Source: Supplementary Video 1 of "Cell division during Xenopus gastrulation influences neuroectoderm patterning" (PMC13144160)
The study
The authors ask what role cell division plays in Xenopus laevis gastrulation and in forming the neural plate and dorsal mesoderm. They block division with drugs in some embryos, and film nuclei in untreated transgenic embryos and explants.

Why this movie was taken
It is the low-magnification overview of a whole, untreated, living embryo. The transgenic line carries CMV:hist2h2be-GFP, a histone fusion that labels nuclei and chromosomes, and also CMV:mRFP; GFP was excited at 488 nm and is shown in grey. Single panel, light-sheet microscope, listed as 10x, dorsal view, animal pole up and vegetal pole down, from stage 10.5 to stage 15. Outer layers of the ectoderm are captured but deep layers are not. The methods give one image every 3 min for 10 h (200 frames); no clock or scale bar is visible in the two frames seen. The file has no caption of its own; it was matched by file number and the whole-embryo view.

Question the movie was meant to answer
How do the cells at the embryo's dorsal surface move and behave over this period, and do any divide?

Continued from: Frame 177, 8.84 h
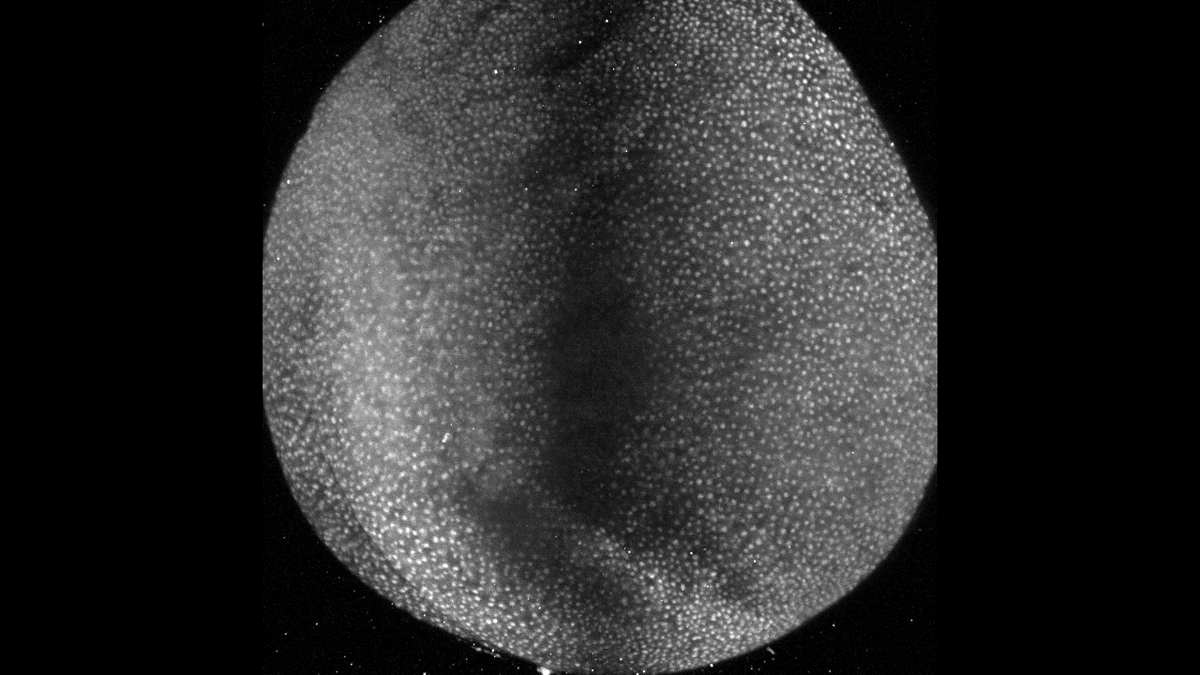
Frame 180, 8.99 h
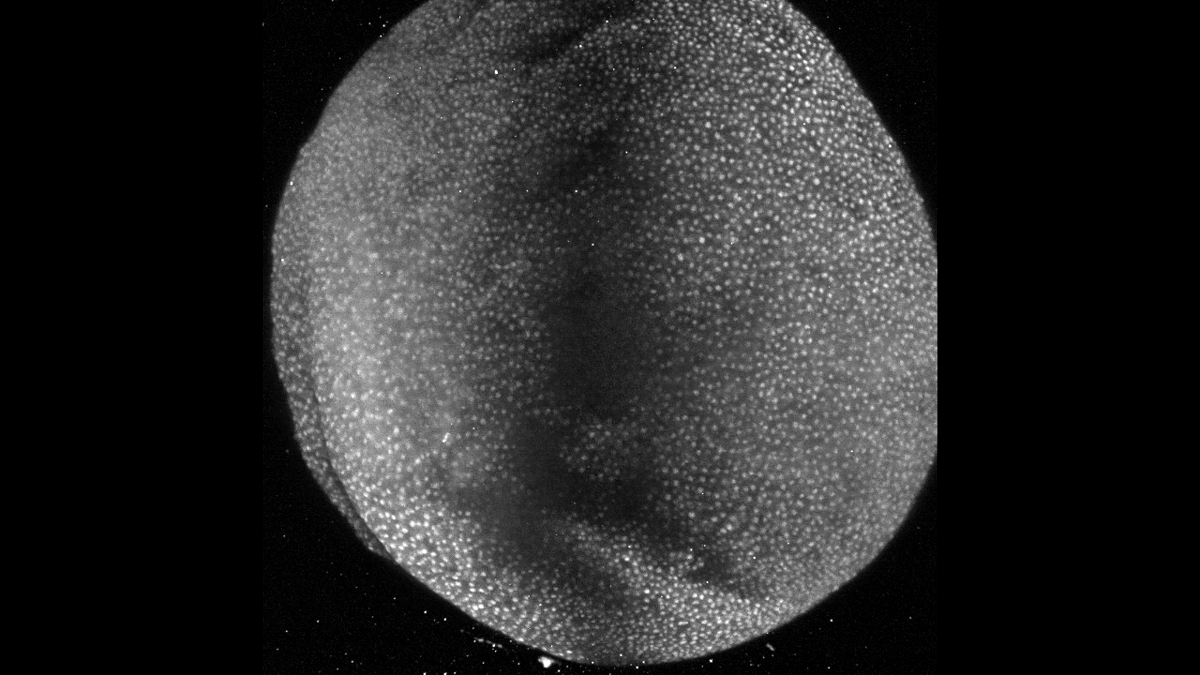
The embryo keeps shrinking, and the ectoderm on the posterior flank buckles more deeply. The crease sharpens and extends anteriorly, and the strip of epithelium beyond it narrows steadily as the outer edge moves in. Nuclei there crowd and then pass from view, so cells are probably being folded or tilted away, not lost. The outline retreats most at the corner between this flank and the tail, and the visible area falls by about another 4% in 9 min.

At the same time the whole dorsal sheet shifts quickly toward the creased flank and a little toward the animal pole, much faster than at any time in the previous hour. Because the flank edge retreats in the same direction as the opposite flank's nuclei advance toward it, rolling alone would not account for the loss of area; collapse of a fluid-filled cavity, probably the archenteron, combined with rolling fits better. External pressure is also possible.

A patch of nuclei emerges in the posterior midline dark zone by 8.94 h and is clearer at 8.99 h, probably sheet relief rising into focus or light as the surface slackens. Its abrupt appearance across many nuclei argues against local divisions, and I resolve no separating chromosomes.

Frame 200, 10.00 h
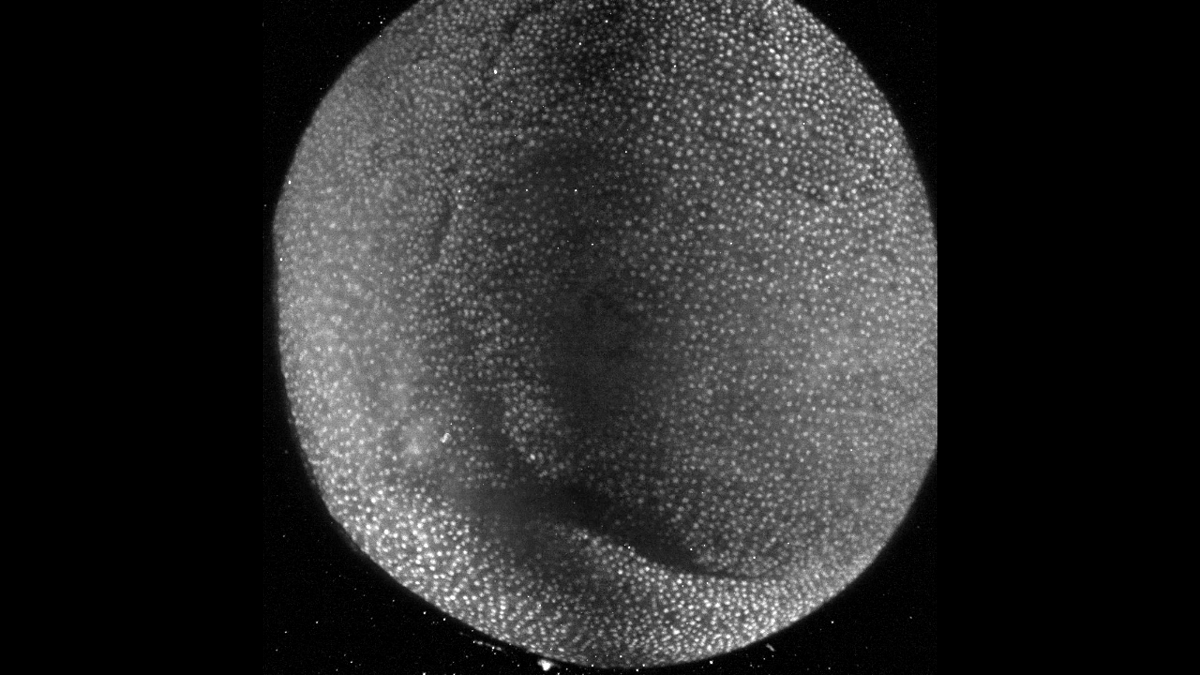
The embryo completes its contraction, rolls, and then slowly swells again, carrying its folded ectoderm around with it. The visible area reaches its minimum near 9.15 h, at least a tenth below its peak at 8.64 h, then recovers somewhat under half of the loss by 10.00 h as both flanks and the tail move outward. A rapid fall with slow refilling suggests that a cavity lost fluid and is regaining some; archenteron collapse is the probable event, though neither the cavity nor the blastopore is in view.

Mostly between 8.99 and 9.35 h, a diffuse bright patch and the raised midline nuclei shift toward the creased flank past the fixed bright bar, then slow markedly. The whole sheet moves this way with almost no internal strain, as rolling about the long axis would produce. The strip beyond the crease is nearly gone by 9.15 h, while the opposite, flattened flank becomes convex again, so neither change was lasting tissue compression.

The midline nuclei now form a longitudinal ridge, and the ectoderm beside the posterior trough acquires a sharp rim by 9.5 h. A short furrow also becomes distinct on the anterior flank. Their persistence supports real relief, perhaps slack epithelium draped over deep axial tissue, but not reopening of the neural folds.

One nucleus at the ridge margin stays bright from about 9.5 h without separating. No divisions are resolved here, unlike in the first 2.5 h, so visible flank cells probably divide rarely by now.

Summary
The dorsal surface behaves as a continuous epithelium that spreads, divides, converges and is then folded, probably largely under forces from deep cells out of view. From 0.00 to 1.26 h the sheet follows the closing lip vegetally and lengthens as its cells divide. The yolk plug leaves view by 1.91 h. Midline nuclei then reverse and stream toward the animal pole while flank nuclei move vegetally and inward, so the surface converges and extends, with narrowing strongest at 4 to 5.5 h. Neural relief emerges at 4.4 to 5.0 h; the folds rise and meet, leaving only an anterior slit at 5.98 h, which is gone by 7.04 h. Fusion and the neural tube are not visible. The embryo swells steadily until 8.64 h, loses at least a tenth of its visible area by 9.15 h, rolls, and partly swells again by 10.00 h.

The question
The movie answers the question for the surface layer. Cells move vegetally, then converge and extend, then follow the folds and later move as one sheet. Divisions do occur. In the first 2.5 h more than 200 nuclei condense to bars that vanish, and on average these leave two spots across the bar's axis; nuclei in tracked flank patches about double, while visible area grows 1.7 to 1.8 times. Candidate plates then become rarer. Between 2.5 and 6 h they leave no clear average pair, and from 6 h no bar-to-pair event is found, although plates of that brightness would still be detected. Whether individual cells stop dividing, and what deep cells do, is not sampled. The movie also cannot show whether division is needed for the movements; that needs the blocked embryos.

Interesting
First, division is concentrated before the strongest convergence, and the later flank stretches without gaining nuclei. I am confident of early divisions and moderately confident of the decline. It could be cell-cycle lengthening or loss of detectability in crowded, tilted tissue; in other work, cells of the neural plate still divide during tube closure (PMC9340557). Higher-magnification tracking, with division blocked before or after 2.5 h, would test whether early division matters for later convergence.

Second, the slit lingers anteriorly after the trunk folds meet. I am fairly confident of the visible order, less so of its cause. Membrane-labelled imaging could measure apical constriction along the axis, and local actomyosin inhibition could test its role. Closure by 7.04 h also looks later than the listed stage 15, so staging should be checked against siblings.

Third, the abrupt shrinkage at 8.64 to 9.15 h resembles archenteron collapse, which in other work occurs after stage 20 as fluid leaves through the blastopore (PMC10182286). Confidence is high for shrinkage, moderate for its cause; rolling accompanies it and other leaks are possible. A tracer in the archenteron, viewed from the blastopore, would distinguish these.

